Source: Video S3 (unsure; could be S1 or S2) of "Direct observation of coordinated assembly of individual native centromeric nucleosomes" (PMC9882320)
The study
The authors attach single centromere DNA molecules to a coverslip, add whole cell extract from mitotically arrested budding yeast (Saccharomyces cerevisiae), and use TIRF microscopy to follow fluorescent kinetochore proteins binding to each DNA. No living cells are filmed.

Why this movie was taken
It is an example of two proteins recorded together at one DNA. Left panel: CEN3 DNA labelled with ATTO 647, with the DNA of interest at or near the centre. Middle panel: Cse4-GFP (the yeast CENP-A, a centromeric histone; 488 nm channel). Right panel: an mCherry-tagged protein (568 nm channel), either Scm3, the chaperone of Cse4 (Video S3), or Ndc10, part of the DNA-binding CBF3 complex (Videos S1 and S2); the file does not say which. Protein images were taken every 5 s and DNA images every 60 s, for 45 min (541 frames). The printed clock is min:sec. Scale bar 3 µm.

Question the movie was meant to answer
When, and for how long, does each tagged protein appear at the position of the DNA, and how do the two signals relate in time?

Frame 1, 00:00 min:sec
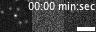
Each spot in the DNA panel is probably one CEN3 molecule tethered to the coverslip, a bare template on which yeast extract proteins could build a centromeric nucleosome. The budding yeast centromere is a short, sequence-defined "point" centromere. From other work, CBF3, which includes Ndc10, recognises its CDEIII element, while the chaperone Scm3 brings Cse4 with histone H4 and is thought to dock through Ndc10. DNA then wraps around a histone core containing Cse4 in place of H3, and this single nucleosome founds the kinetochore that holds the chromosome to a microtubule.

The experiment asks whether Cse4 arrives with its partner, Scm3 or Ndc10 (the file does not say which), and whether each visit is a brief failed attempt or a lasting deposition. TIRF favours molecules held at the surface, since freely diffusing ones blur into background.

At clock zero, the CEN3 molecule of interest is a bright central spot among several dimmer neighbours, but neither Cse4-GFP nor the mCherry protein forms a distinct spot at the matching position. The centromere therefore has no detectable tagged protein yet. Unlabelled proteins, or a single fluorophore too weak to rise above the noise, could still be present.

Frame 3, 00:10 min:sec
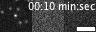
The CEN3 molecule still holds no detectable Cse4-GFP or mCherry-tagged protein ten seconds in: at 5 and 10 s, neither protein channel shows a spot at the DNA position that persists or stands out from the grain. A centromere without a visible visitor this early is unsurprising. Stable Cse4 deposition needs several partners to meet on one short DNA, and any encounter much shorter than the 5 s sampling could be missed, so the search for the site may already be under way unseen.

The unchanged DNA spots say nothing new about tethering, because DNA is imaged only every 60 s and this is probably the same picture repeated.

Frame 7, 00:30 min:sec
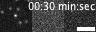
The CEN3 molecule still has no detectable Cse4-GFP or mCherry-tagged partner. From 15 to 30 s, no spot in either protein channel holds its place at the DNA position from one image to the next, and the grain there flickers as it does elsewhere. The parts of the neighbouring DNA molecules' positions that can be seen clear of the clock and scale bar are equally empty, so nothing suggests rapid loading in this small field.

Half a minute without a visitor argues against a bright complex already sitting stably on this centromere, but says little about how fast the proteins can bind. Waiting times for single molecules are random, and one empty DNA cannot give a rate. Untagged extract proteins may already be bound, and dim or sub-5 s visits could escape detection. The GFP channel's even haze could be unbound Cse4-GFP, extract autofluorescence or contrast scaling, so it does not measure the Cse4 supply.

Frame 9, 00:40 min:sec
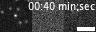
The CEN3 molecule remains without a detectable Cse4-GFP or mCherry-tagged partner at 35 and 40 s, as no spot in either protein channel stands out from the grain at the DNA's position. This DNA is therefore still in its waiting period, with neither a visible first encounter nor a lasting deposition to time.

At 40 s, a small bright point appears in each protein channel, but neither lies over the central DNA or clearly over a neighbouring one, and the two do not coincide. The Cse4-GFP point is no stronger than ordinary flicker. The mCherry point touches the clock lettering, so it could be a molecule briefly stuck to the coverslip, noise or a compression effect. Neither was there at 35 s, so neither counts as centromere binding. This is why position matters here: only a protein that colocalises with DNA can be read as a candidate assembly step.

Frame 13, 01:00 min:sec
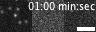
The CEN3 molecule has survived its first minute on the coverslip, still without a detectable Cse4-GFP or mCherry-tagged partner. A fresh DNA image at 01:00, the first visible update, shows the central molecule and its neighbours still in the same arrangement, so the tethers are holding. They are displaced together very slightly, which is drift, not DNA movement.

The central DNA is dimmer than before while several neighbours are not, so focus or illumination alone is an unlikely cause. Probably some ATTO 647 dye bleached or blinked, perhaps because the spot carries more than one dye or DNA. This reports the state of the label, not loss of the DNA or nucleosome wrapping.

The off-target points seen at 40 s were gone by 45 s, so they were noise or very brief surface contacts. At the DNA position, faint grains come and go but none persists, so no centromere assembly step can yet be timed.

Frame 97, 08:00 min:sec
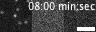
The central CEN3 molecule probably held the mCherry-tagged protein for about two minutes, from about 05:10 to 07:20, and is bare again by 08:00. The signal is centred on the DNA, is brightest from 06:50 to 07:20 and vanishes within one 5 s image, as expected when the last fluorescent copy leaves or bleaches. No Cse4-GFP accompanies it, so the partner reached this centromere before any visible Cse4 and did not keep one there.

The file does not name the partner, but the order of the paper's movies and the behaviour of its two sibling movies make Ndc10 likelier than Scm3. If so, CBF3 may have bound its CDEIII site without yet completing assembly, or a dark Cse4 came with it. A second mCherry spot, about 0.6 µm away with no visible DNA under it, lasts from about 05:20 to 06:40. Surface sticking or an undyed DNA therefore also occurs here, and overlap alone is not proof of specific binding.

The central DNA stays tethered, its dye signal fluctuating without a lasting fall. One dim neighbour disappeared between about 02:30 and 03:50, through dye bleaching or detachment.

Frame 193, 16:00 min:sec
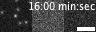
The central CEN3 molecule probably received its first visible Cse4 and lost it after about two minutes. Cse4-GFP appears on the DNA at about 08:05, some 45 s after the earlier mCherry signal ended, stays until about 10:15, then the site is empty to 16:00. No mCherry signal overlaps this visit, so the Cse4 signal is not bleed-through and the tagged partner was not visibly needed to hold it. A dark partner copy remains possible.

This visit looks like an unstable encounter in which the DNA never became securely wrapped, although GFP bleaching could also end the signal. In related extracts, Cse4 residences on centromeric DNA have median lifetimes of about two minutes (PMC11876619), so this visit is ordinary.

The two neighbouring DNAs on the scale-bar side receive only the mCherry protein. One has repeated short visits, including around 11:00 to 12:10 and 15:20 to 15:40; the other has one near 14:00. Neither shows clear Cse4-GFP. These visible spots, with the steady DNA signal, argue that loss of focus does not explain the empty centre. The template is present and partners are binding, so a step after first contact probably limits assembly.

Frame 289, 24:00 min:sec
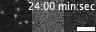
The central CEN3 molecule probably takes on Cse4 for far longer than before. Cse4-GFP appears at about 16:45 and is strong for a minute, then dims to about half from 17:55 to 19:40 while still centred on the DNA. It recovers, roughly doubles from 20:50 to 22:50, and falls back to its earlier level by 24:00. The dim spell could be one flickering GFP or loss and replacement of a molecule, but from about 19:45 the site stays occupied. This outlasts the earlier two-minute visit and fits a Cse4 particle that has become better anchored, perhaps by DNA wrapping, which GFP cannot report.

The doubling could be a second Cse4 joining the first. The study reports two copies of Ndc10 and of Cse4 on CEN3 in its endpoint assays. A change in GFP emission could also produce it.

No convincing mCherry signal joins Cse4 here, with at most a trace near 17:00. If the partner is Ndc10, this seems odd because Ndc10 is needed for Cse4 deposition (PMC11876619), so a dark or bleached copy may be present. The nearer scale-bar-side neighbour shows the reverse: mCherry from 16:40 to 18:15, briefly near 19:00 and on and off from 21:20, without clear Cse4.

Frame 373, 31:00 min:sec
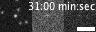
The central CEN3 molecule keeps its Cse4 and is now joined by the mCherry protein. Cse4-GFP stays on the DNA from 24:00 onward. The mCherry signal arrives at about 27:55, is strongest from 29:10 to 30:25 and weaker but still present at 31:00. The order is therefore resolved for this encounter: Cse4 had been visible for minutes before the tagged partner appeared. This matches the paper's description of its movie in which Ndc10 associates after stable Cse4, so the partner is probably Ndc10. A dark Ndc10 could still have been there first, so the visible order need not be the order of assembly.

Cse4-GFP more than doubles at about 29:30, roughly a minute and a half after the partner arrives. A second Cse4 may have joined the particle, or GFP brightness changed. One such coincidence cannot show that the partner recruited it.

The nearer scale-bar-side neighbour holds the mCherry protein from about 25:45 and gains Cse4-GFP from 26:40 to 27:35, while mCherry is still present. Both signals then end within seconds of each other. Here the partner came first and the joint complex lasted only about a minute, so on these DNAs either protein can be seen first and presence of both does not ensure stability.

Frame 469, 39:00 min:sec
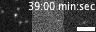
The central CEN3 molecule probably retains Cse4 while losing its tagged partner. Cse4-GFP stays bright until about 32:50, then falls to roughly a third, with a brief recovery near 33:40. It remains dim but centred on the DNA to 39:00, where single images often hide it in the grain. The fall could be loss of one Cse4, GFP bleaching, or a change in emission, but not emptying of the centromere.

The mCherry protein overlaps Cse4 until about 35:25, apart from a gap near 32:35 to 33:05, and then disappears while Cse4 stays. The visible joint complex therefore lasted about seven and a half minutes with that gap. Continued Cse4 afterward suggests that the labelled partner is not needed to hold it, though bleached mCherry could hide a partner that stayed.

The neighbours show that these proteins can also bind separately. The nearer scale-bar-side DNA carries the mCherry protein with few gaps from about 31:10 to 39:00, without Cse4. The other scale-bar-side DNA carries Cse4-GFP from about 31:20 to 32:25 and again from 36:30 through 39:00, without mCherry. Binding at the DNA positions over minutes favours real association over chance contact, but neither neighbour has a visible two-protein complex here.

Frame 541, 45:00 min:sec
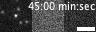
The central CEN3 molecule probably ends the recording still holding Cse4. Cse4-GFP remains on the DNA from 39:00, brightens from about 41:35 to 43:50, and is dim but still centred there during the last minute, although single images such as 44:45 lose it in the grain. The signal at 44:30 is therefore more likely part of this long occupancy than a new visit. No mCherry signal returns to this DNA.

Cse4 has been visible here, with fluctuations, for about 28 min since 16:45, or 25 min if counted only after the dim spell that ended near 19:40. Its true residence is longer, because the recording stops first. This is strong evidence for lasting Cse4 association, but repeated replacement would look the same and GFP does not show whether DNA is wrapped.

On the farther of the two scale-bar-side neighbours, Cse4 disappears at about 40:10, after some three and a half minutes, so not every Cse4 that binds stays. The nearer one continues to hold the mCherry protein with gaps until nearly the end and shows no Cse4. If this is Ndc10, CBF3 binding alone is not enough to ensure stable Cse4 within this time.

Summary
Tethered CEN3 DNA offers yeast extract proteins a site for building one Cse4 nucleosome. From other work, CBF3 recognises the centromere, Scm3 delivers Cse4 with H4, and Ndc10 is needed for Cse4 deposition (PMC11876619). The central DNA is bare at first. The mCherry protein, probably Ndc10, holds it from about 05:10 to 07:20 without Cse4. Cse4 then visits alone from about 08:05 to 10:15 and leaves. From about 16:45 Cse4 returns and remains, with a dim spell from 17:55 to 19:40, to the end at 45:00. The mCherry protein joins this Cse4 from about 27:55 to 35:25, with a short gap near 32:50, and is not seen afterward. Cse4-GFP brightness roughly doubles from 20:50 to 22:50 and again from 29:30 to 32:50. The sequence fits separate, short early encounters followed by lasting Cse4 association. DNA wrapping is not reported by any label, and bleaching or molecular replacement could hide parts of the sequence.

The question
The movie answers this for one DNA. Cse4-GFP appears for about two minutes, then for at least 25 min (28 min if the dim spell is continuous), cut off by the end of recording. The mCherry protein appears for about two minutes before any visible Cse4, and later for about seven and a half minutes during the long Cse4 stay. In the joint encounter Cse4 was visible about 11 min before its tagged partner and persisted after the partner's signal ended. This matches the paper's description of Video S2, Ndc10 after stable Cse4. A sibling movie shows mCherry starting together with stable Cse4, as described for Scm3 in Video S3, and another shows mCherry first, as in Video S1. The identification as Ndc10 is therefore likely, though not printed in the file. Visible order need not be assembly order, because a dark or bleached Ndc10 may have been present. A neighbour with mCherry before Cse4 shows that both visible orders occur.

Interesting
1. Cse4 stays two minutes once and over 25 min the next time on the same DNA. The second particle may have become wrapped or gained stabilising kinetochore proteins. In the study's movie of CDEIII-mutant DNA, Cse4 on the central DNA makes only one visit of about two and a half minutes and one of about a minute at the end of 33 min. Confidence is high for the difference in durations and low for its cause. Following DNA wrapping and other kinetochore proteins with Cse4 on many DNAs would test it.

2. Cse4-GFP brightness switches between levels about twofold apart, and the levels of the brief neighbour visits are close to the lower one. One and two Cse4 copies could alternate on one centromere; the study reports two copies of Cse4 on CEN3 in endpoint assays. GFP blinking is an alternative. Confidence is low to moderate. Counting bleaching steps on DNAs frozen at each level would test it.

3. One neighbour holds the mCherry protein for most of the last 14 min without visible Cse4 during that time, while another holds Cse4 for several minutes without mCherry. If the partner is Ndc10, stable CBF3 binding is not sufficient for lasting Cse4, and dark copies may explain Cse4 seen alone. Confidence is moderate for the separate binding and low for its meaning. Measuring the labelled fractions and depleting Ndc10 would separate these.

